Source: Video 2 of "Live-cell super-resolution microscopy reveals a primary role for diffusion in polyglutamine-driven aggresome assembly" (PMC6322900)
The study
The authors use human HEK (Flp-In T-REx293) cells with tetracycline-inducible expression of HDQ72, a partial huntingtin exon 1 with 72 glutamines, fused to EGFP or to SNAP-tag. They combine super-resolution imaging, particle tracking and modelling to study how aggregates form and are transported.

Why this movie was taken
It is a close-up from high-speed structured illumination microscopy (SIM, resolution about 90 nm) of small aggregates in the cytosol of a living cell. Green is HDQ72 protein; whether the tag here is EGFP or dyed SNAP is not stated. No drug treatment is mentioned. Single panel, 57 frames. Video 2 is listed as recorded at 6 Hz (about 0.17 s per frame); no clock is printed. The white bar is unlabelled; bars in the related figure panel are 500 nm.

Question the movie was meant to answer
How do individual small aggregates behave in the cytosol over a few seconds, in position, shape and relation to one another?

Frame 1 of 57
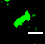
Huntingtin exon 1 with 72 glutamines (HDQ72), well past the Huntington's disease threshold of roughly 36 to 40, is prone to self-assembly. In other work, such fragments form oligomers and β-sheet-rich fibrils through polyglutamine contacts, and small aggregates grow by taking up protein, by colliding and sticking, and by being carried by motors along microtubules toward a large inclusion body. Chaperones and degradation pathways oppose this. Here the HEK cell makes tagged HDQ72 on tetracycline induction, so signal reports where the protein is concentrated, and a few seconds of fast SIM can show whether aggregates diffuse, are driven, rotate, bend, join or split.

At the start, HDQ72 has already condensed into one elongated, irregular aggregate, roughly 600-700 nm long and 200 nm wide if the bar is 500 nm. Its broader, angular head and side projections suggest several smaller units that have stuck together without rounding up as a liquid droplet would, though one frame cannot establish its material state, and the saturated signal hides internal structure. Much smaller, dimmer HDQ72 particles lie around it, one close to the head, and part of another bright aggregate enters the field. These are probably small oligomers or aggregates, but the faintest could be reconstruction noise.

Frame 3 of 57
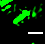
The main HDQ72 aggregate behaves as one coherent body. Over about a third of a second it keeps its rod shape, broad head and nearly the same orientation while shifting sideways by roughly 100 nm (if the bar is 500 nm). A free particle this size in water would, by rough estimate, diffuse more than a micrometre and tumble in that time, so crowded cytosol or attachment to the cytoskeleton or other structures probably holds it back. Three frames cannot separate restrained jiggling from transport.

The neighbouring aggregate enters much further, and the gap between the two narrows. Because they move in opposing directions, stage drift alone cannot explain this; the neighbour may be carried, diffusing or rising into focus.

The head's pointed tip and the side projections vanish within one frame, which weakens my earlier reading of them as stuck-on units. The satellites and streaks that multiply around both aggregates could be small HDQ72 particles, but motion during SIM acquisition can create similar features, so I would not call this shedding or capture.

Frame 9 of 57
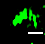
Proximity does not lead to lasting fusion in this second, on either side of the main rod. The neighbouring HDQ72 aggregate that had been closing in on its flank reshapes and withdraws within one frame and is gone by the next. It clears roughly 300 nm in about 0.17 s (if the bar is 500 nm), at least 1.5 µm/s if it left sideways. That is within motor range, but a diffusive step or loss of focus fits too.

On the head side, what had been small satellites becomes, within one frame, a bright branched body whose footprint approaches the rod's own. It is probably another aggregate arriving or rising into focus. It looks linked to the head for five frames, then resolves into upright strips with a gap of about 60 nm. This could be a loose contact lasting over half a second, but spaces below about 90 nm can look bridged, so neither the link nor its breaking is certain, and the pieces change shape too fast to follow individually.

The rod itself stays put, its centre moving by only tens of nanometres per step and its long axis returning to where it was, which strengthens the case for crowding or tethering. A small particle farther away also barely moves, arguing against drift.

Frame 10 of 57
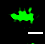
The main HDQ72 aggregate appears to swing as a stiff body. After holding its orientation, its long axis turns by roughly 40-45° in about 0.17 s, the head and tail each moving about 250 nm in opposite directions (if the bar is 500 nm) while the middle shifts by less than 100 nm. A distant particle hardly moves, so drift does not explain it. The earlier restraint therefore looks looser than I suggested: a firm hold at one end fits poorly, while a flexible attachment near the middle or a crowded pocket would permit turning. Thermal rotation could suffice for a body this size, so a motor is not required.

The head now reaches where the strips of HDQ72 lay, most of that separate material is gone, and the main body's footprint is about a quarter larger than just before. The strips may have joined the rod or come to lie over it, which could also mimic part of the turn. Loss of the strips from focus with the rod showing a broader face is equally possible, and saturation prevents a mass check. The new thin spikes may be motion artefacts.

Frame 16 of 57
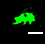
The turn now looks like a lasting change of pose: the main HDQ72 aggregate stays nearly level for most of the next second, then begins to tilt by only 5-8° in the last step. Its centre drifts less than 100 nm (if the bar is 500 nm). A sudden turn followed by a pause fits a body loosely caged by cytosol or flexibly tethered, and nothing here requires a motor.

The body also stays broad, its footprint about 40% larger than before the turn throughout this interval. The persistence over a second makes a one-frame artefact unlikely. The head-side strips may have stuck to or settled over the rod, or the rod may have rolled to show a wider face; saturation hides whether protein was added.

An HDQ72 aggregate appears early beyond the head, joined to the main body by a thin strand for one frame, then retreats and is lost from view. It lies on the side where the strips were, not where the first neighbour left, so it may be part of that material. The strand could be a weak contact, but motion during acquisition could draw the same line. The body's projections, evenly spaced at roughly 150-180 nm for two frames, and its one-frame holes are more like SIM reconstruction artefacts than fibrils.

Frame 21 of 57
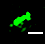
The main HDQ72 aggregate is rocking back and forth about its middle as a nearly straight body. Its long axis rises by about 20°, falls back over two frames to nearly level, then swings up by roughly 20-25° in the last 0.17 s, while its centre drifts less than 100 nm (if the bar is 500 nm). Reversals around a fixed centre fit thermal motion in a crowded pocket or on a flexible tether better than steady motor transport. The pause has given way to a change of angle at nearly every step.

The body also slims back to about its earlier footprint over these frames, and new HDQ72 material appears beside the tail and along one flank as it does so. A loosely held or overlapping piece coming away would explain both, but so would the rod rolling to a narrower face with motion artefacts during the fastest swing. Only persistence of the new material would favour separation.

A knob on the same side of the head keeps returning and roughly follows these turns, so this projection may be a real subunit, though the narrow neck below it is seen clearly only in this frame.

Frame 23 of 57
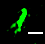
The main HDQ72 aggregate keeps turning the way it was last swinging. Its long axis steepens by about 10° and then 25°, so over half a second it has gone from nearly level to roughly 65-70°. Its centre shifts by only tens of nanometres (if the bar is 500 nm), so it still pivots around its middle. Three steps in one direction make "rocking" too narrow a description and suggest a roomy pocket or flexible tether. Random thermal rotation, slowed by cytosol, remains enough to explain them.

The small HDQ72 material near the tail persists, which strengthens the case for real particles. A bright piece below the tail is barely joined to it in one frame, then appears as a bead on a clear neck as the tail swings toward it. This could be an early end-on attachment, but unresolved proximity or a reshaped tail tip fits too. Another piece beside the tail stays close without merging.

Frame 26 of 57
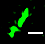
A second HDQ72 aggregate probably meets the main one at its tail and separates again within about half a second. The tail becomes a much broader mass for two frames, with a small hole between the two sides in the second. It then resolves into the original rod and a separate irregular body, roughly 400 nm long if the bar is 500 nm. The rod is still about 650-700 nm long, which favours an aggregate arriving or rising into focus over the rod breaking, though saturation prevents a mass check. Whether this is the earlier neighbour cannot be told.

If they touched, the contact was weak or too brief for stable polyglutamine bonding; overlap at different depths would look the same. The remaining gap is close to the resolution limit, so a fine link could persist.

The tail bead I suggested might be attaching is no longer distinct, so lasting end-on attachment is unsupported. The rod has also stopped its large swing, holding near 65-70°, perhaps because its neighbour crowds it.

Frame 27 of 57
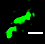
The main HDQ72 aggregate breaks its brief hold and swings back, its long axis dropping by about 35-40° in 0.17 s to roughly 25°. Its head and tail each sweep about 200 nm in opposite directions while its centre moves only about 25 nm (if the bar is 500 nm). This reversal supports thermal turning about a loosely confined middle over steady rotation by a motor. It also weakens my suggestion that crowding by the neighbour had stopped the swing.

The neighbouring aggregate stays close and separate, shifting by under 100 nm without turning to match. A rigid bond between them is therefore unlikely, though the gap is still near the resolution limit and a flexible link could persist. The neighbour now looks hooked and the rod's head kinked against its shaft, perhaps because flexible joints connect their subunits, but motion during acquisition could bend both outlines. A small particle remains beside the moving head, brighter than before; whether it is the same one is unclear.

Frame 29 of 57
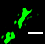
The two HDQ72 aggregates part without merging. The neighbour steps away by about 180 nm within 0.17 s, opening the gap beside the rod's tail from near the resolution limit to several hundred nanometres (if the bar is 500 nm), then shifts less and partly sideways. The clear gap makes the fine link I left open unlikely, so any contact was weak or only apparent. One step without sustained travel fits diffusion as well as a motor.

The main rod first holds near 20°, then swings by about 40° to roughly 65°, while its middle moves only tens of nanometres. A second large swing to the steep pose without the neighbour alongside further favours loose confinement and thermal turning.

Its head changes from one upright finger to a two-pronged fork, while the neighbour thins and then appears as two lobes around a slit. Flexible subunits or tumbling in depth could do this, but motion during acquisition is likely during such a fast swing.

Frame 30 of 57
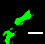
The main HDQ72 aggregate reverses again, turning about its own middle as a nearly rigid rod. Its long axis drops from steep to roughly 35°, and its head and tail each sweep about 150-200 nm (if the bar is 500 nm), while its centre moves only tens of nanometres. This continues the pattern expected of thermal turning in a loose pocket or on a flexible tether.

The head's two prongs appear to turn with the rod, as a blunter point and a faint thin strand. That makes the fork more likely to be real projecting subunits than I suggested, though the strand could still be a motion artefact.

The tail sweeps over the spot held by a small HDQ72 particle, which is no longer separate, while another bead lies against the tail's flank. Capture and unresolved overlap look alike here.

The neighbour stays well apart. It changes from two lobes to a hooked, branched outline with little net movement, perhaps through tumbling in depth or flexing of loosely joined subunits.

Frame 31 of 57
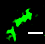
The neighbouring HDQ72 aggregate returns toward the main rod, so their earlier parting was not the end of the encounter. Its body shifts by roughly 150 nm in 0.17 s, bringing most of it into the field, and its leading tip ends about 100 nm from the rod's tail (if the bar is 500 nm). Reversing direction within a few frames suits diffusion in a shared crowded region better than sustained motor travel, though a loose common tether is possible. The gap still looks clear, so there is no sign of joining.

The bead beside the neighbour is replaced by a narrow tip near the same place. It may have been a dimly linked part all along, or may now simply overlap.

The rod pauses, holding within a few degrees of 35° with its centre almost fixed. The bead on its tail flank fades, giving no support for stable capture. The faint strand at its head is now a separate, dimmer particle, which weakens my reading of it as a firmly built prong; the newly jagged edges probably reflect reconstruction.

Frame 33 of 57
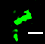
The neighbouring HDQ72 aggregate may be a loose pair of smaller units rather than one solid body. Its branched outline becomes two lobes on a thin neck, and by the next frame a dark gap of about 50 nm separates them (if the bar is 500 nm). The two lobes seen around a slit earlier support this reading. It is not yet fragmentation: the gap is below the resolution limit, and the upper lobe dims at the same time, so it may be tilting out of focus and hiding a link. Two aggregates that only overlapped before would look similar.

The main rod stays near 30-35° with its centre almost fixed, extending its pause to about half a second. The neighbour still does not join its tail, so renewed proximity has again not produced fusion.

A small HDQ72 particle lies clear of the rod's flank for two frames, moving only tens of nanometres. It could be the material seen near the head, about 250 nm away, or another particle coming into focus.

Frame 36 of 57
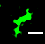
The neighbouring HDQ72 aggregate now appears to link to the main rod's tail. The rod's tail narrows to a point facing it, a faint break gives way to a continuous thin strand, and the strand then brightens and thickens as the neighbour moves roughly 100 nm closer over half a second (if the bar is 500 nm). This contact strengthens over successive frames while the rod stays near 30-40°, so it is more convincing than the earlier one-frame strand. Polyglutamine contacts between projecting subunits could form such a bridge, although separate tips below the resolution limit would look joined too. The two bodies remain distinct, as expected for end-on sticking rather than liquid coalescence.

A bead beside the tail also persists for two frames, then becomes continuous with it as a side knob; capture is possible but unproven. The gap between the neighbour's lobes closes, giving no support for fragmentation. The rod's pause now lasts about a second, but it began before the link appeared, so the link did not start it.

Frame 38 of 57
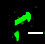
The apparent bridge between the two HDQ72 aggregates does not last. Its strand gives way first to a gap of about 50-70 nm, too narrow to rule out a fine link, while the neighbour's body has barely moved. Within the next 0.17 s the neighbour steps back by roughly 130 nm and the gap widens to about 200 nm (if the bar is 500 nm). I gave that contact too much weight: it was either a weak, reversible touch between projecting units or two unresolved tips, not stable polyglutamine bonding.

The rod stays near 25-30° with its centre almost fixed before and after separation, so the neighbour was probably not holding it; a snug pocket or its own tether could.

The rod's tail knob disappears, its head prongs give way to a blunt crosspiece, and the neighbour's beaded side arm vanishes, leaving a compact wedge. Tumbling in depth or flexing could contribute, but changes this fast may be reconstruction effects. A dim particle at the rod's flank may be the earlier bead, still without clear capture.

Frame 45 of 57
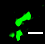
The main HDQ72 rod has settled into a pose it can keep. Its long axis has stayed within about 20-40° for roughly 2.5 s, against a change at most steps over the preceding two and a half seconds, and its centre has moved only tens of nanometres. A free thermal rotor would rarely stay so still, so its pocket has probably tightened or it has gained another attachment. Its ends thicken until it looks like a dumbbell, but shapes this changeable do not show growth.

The neighbour approaches the tail twice, to about 60 nm and then about 140 nm (if the bar is 500 nm), backing off to over 200 nm between. The nearer approach is below the resolution limit and shows only a dim haze in the gap, so a fine link then cannot be excluded, but nothing holds. Closeness alone evidently does not make these aggregates stick. The neighbour's apparent shrinkage and recovery within a second suggest tumbling or focus changes rather than lost protein.

A small HDQ72 particle recurs on the neighbour's outer side, now much brighter and about 190 nm wide. It could be a loosely held companion, a detached piece or a new arrival. The dim bead at the rod's flank reappears where it was over a second ago, hinting at weak retention, though a reconstruction artefact is possible.

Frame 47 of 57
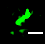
The main HDQ72 rod leaves the pose I said it could keep: continuing the small upward tilt of the step before, its long axis rises from about 35° to 45-48° in 0.17 s, then holds. The head moves roughly 80 nm while the tail shifts only tens of nanometres (if the bar is 500 nm), so this step pivots nearer the tail than the middle. A flexible hold there, or tighter crowding around the tail, fits better than a uniformly tightened pocket, though one step could be chance.

The neighbour probably tips or moves out of focus. Its far end shortens first, then only a dim wedge remains near its rod-facing side. Protein dissolving this fast is unlikely, and a field-wide focus change would not leave the rod bright. The small companion dims, then recovers while the neighbour fades, which argues against rigid attachment.

The head again looks forked, modestly reviving real projections as an explanation. The flank bead is replaced by ragged protrusions, so capture stays unproven.

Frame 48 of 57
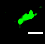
The main HDQ72 rod now shifts as a whole instead of only pivoting: head and tail both move roughly 100 nm in the head's direction within 0.17 s (if the bar is 500 nm), while its long axis drops from nearly 50° to about 30°. The tail's move weakens the hold I proposed there; a loose pocket or a long, flexible tether fits better. One step of this size is within reach of diffusion, so it does not show motor transport, and no clear reference particle remains to rule out drift.

The head's upright finger and thinner side prong travel with it, which strengthens the case that both are real projecting subunits.

The neighbour's remnant and its small companion both disappear from view. Moving out of the thin focal layer is likelier than dissolving so quickly, and their loss together suggests a shared shift in depth, though not a physical link. The tail has no visible bridge to another large aggregate.

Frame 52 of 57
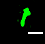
The main HDQ72 rod turns steadily back to the steep pose, pivoting near its middle again. Its long axis stays near 30° for one step, then climbs through about 40° and 55-60° to just over 70° in the next half second. Head and tail sweep roughly 200 and 130 nm in opposing directions, while the centre moves only tens of nanometres (if the bar is 500 nm). The one-step shift toward the head was therefore not the start of transport. Repeated returns to this steep angle may mark one edge of the rod's pocket or tether range; thermal rotation can still drive the swing.

The head's finger and opposite heel turn broadly with the shaft, as expected of a stiff, hammer-headed aggregate. The thin side prong, which I read as built in, becomes a dim particle that follows the head for two frames, seems to touch it, then vanishes: a loosely held piece or a reconstruction artefact.

The neighbour stays out of view, so this swing does not need its contact.

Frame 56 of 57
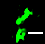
The main HDQ72 rod leaves its steep pose before the neighbour returns, so this swing needs no push from it. Over two steps the shaft drops from about 70° to about 40°, then holds near 40-45°. The tail sweeps roughly 150 nm while the head's finger stays upright almost in place (if the bar is 500 nm). That bend weakens my stiff, hammer-headed picture: a flexible joint between head and shaft fits better, although motion artefacts remain possible.

The neighbouring aggregate reappears as a wedge beneath the rod and one frame later is a broad, branched body about 500 nm long. Protein cannot plausibly assemble that fast, so it probably rose back into focus or tumbled; whether it is the same body cannot be told. The hole in it is below the resolution limit. It lies about 150 nm from the tail, with a faint wisp between but no continuous bridge.

A dim particle stays beside the head for three frames, then joins it as a knob, strengthening the case for a loosely held piece; capture is still unproven.

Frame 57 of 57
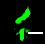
The two HDQ72 aggregates end the movie close together but still separate. The wisp between them is gone and the gap has widened slightly, to roughly 200 nm (if the bar is 500 nm), so this approach also produces no lasting bond. The neighbour narrows from about 320 to 140 nm while its length changes less. It may be a flattened body turning edge-on, although a reconstruction change would look similar. Its side beads could be real subunits, but one frame cannot show that.

The rod's tail moves only about 20-30 nm and its head still points more steeply than the shaft, modestly supporting a bend or flexible joint. I gave the head's knob too much weight: it disappears in one step, so capture is unsupported.

After about 9 s, the rod remains near 650 nm long. It has turned repeatedly but only within an arc of roughly 70°, and its centre has stayed within about 200 nm, with no lasting growth or fusion and no directed transport. That is expected of a solid aggregate driven thermally in a snug pocket of crowded cytosol or on a flexible tether.

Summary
HDQ72 carries enough glutamines to self-assemble. In other work, such fragments form solid or gel-like aggregates that grow by taking up protein or by colliding and sticking; in yeast, inclusion growth fits random collision better than active delivery (PMC8368079). Here a rod about 650 nm long (if the bar is 500 nm) is already present and probably moves thermally inside crowded cytosol or on a flexible tether. Times assume 6 Hz.

The rod holds its pose at first, then turns by 40-45° near 1.5 s and stays nearly level for about a second. It swings back and forth until about 4.8 s, stays within 20-40° until about 7.3 s, then swings again to about 70° near 8.5 s and back to about 40-45°. Its centre ends only about 100 nm from where it began.

In the first seconds one aggregate approaches the flank and leaves, while another body looks linked to the head for over half a second. When that head-side material vanishes, the rod's footprint is up to about 40% larger for over a second, then returns to normal by about 3.3 s. A further body meets the tail near 4 s, appears bridged to it at about 5.7-5.8 s, separates by 6.2 s and leaves view near 7.8 s. It, or another, returns before the end at 9.3 s. No lasting fusion, lasting growth or directed transport is seen.

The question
The movie answers this partly. For position, the answer is fairly clear for one aggregate: the rod turns repeatedly, within an arc of roughly 70°, while its centre stays confined (frames 1, 10, 21, 27, 30, 52 and 57). For shape, the rod core persists without rounding up, as expected of a solid. The changing prongs, beads and holes cannot be trusted, because sample motion during multi-shot SIM can create artefacts that change over time (PMC11621023). For relationships, close approaches end in separation (frames 9, 29, 38 and 57). The bridge near frame 36 was transient or unresolved, and the broad phase in frames 10-17 may be a piece joining or overlapping and then coming away, or the rod rolling. Saturation, one focal plane and about 9 s prevent measuring protein gain, proving contact or excluding slower transport.

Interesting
1. The rod is confined in angle as well as in position. It turns by about 13° per frame and 24° over a second, but the spread then levels off near 20-30° and the rod never completes a turn. Its centre moves about 40 nm per frame, yet only about 60-70 nm over 1-4 s. A free body with these turning steps should, by rough estimate, wander 0.5-1 µm in 9 s. A pocket or flexible tether could restrain it. I am moderately sure, assuming the field was not re-centred on it. Three-dimensional tracking against a fixed cell structure, with microtubule or actin depolymerisation, would test this.

2. Aggregates come within about 60-150 nm repeatedly without lasting attachment. Bound chaperones could shield sticky surfaces; in vitro, DNAJB1 binds aggregated as well as soluble huntingtin exon 1 beside the polyglutamine (PMC9365803). Flanking sequence or the tag could also do so, or the bodies may pass at different depths. The lack of lasting fusion is fairly sure; the cause is a guess. Fast volumetric imaging with two-colour HDQ72 would test contact, and chaperone labelling or inhibition would test shielding.

3. The head sometimes turns differently from the shaft (frames 56 and 57), perhaps because a flexible joint connects stuck-together units. I have low confidence. Unsaturated raw data reconstructed several ways, then correlative cryo-electron tomography, could show whether a joint exists.

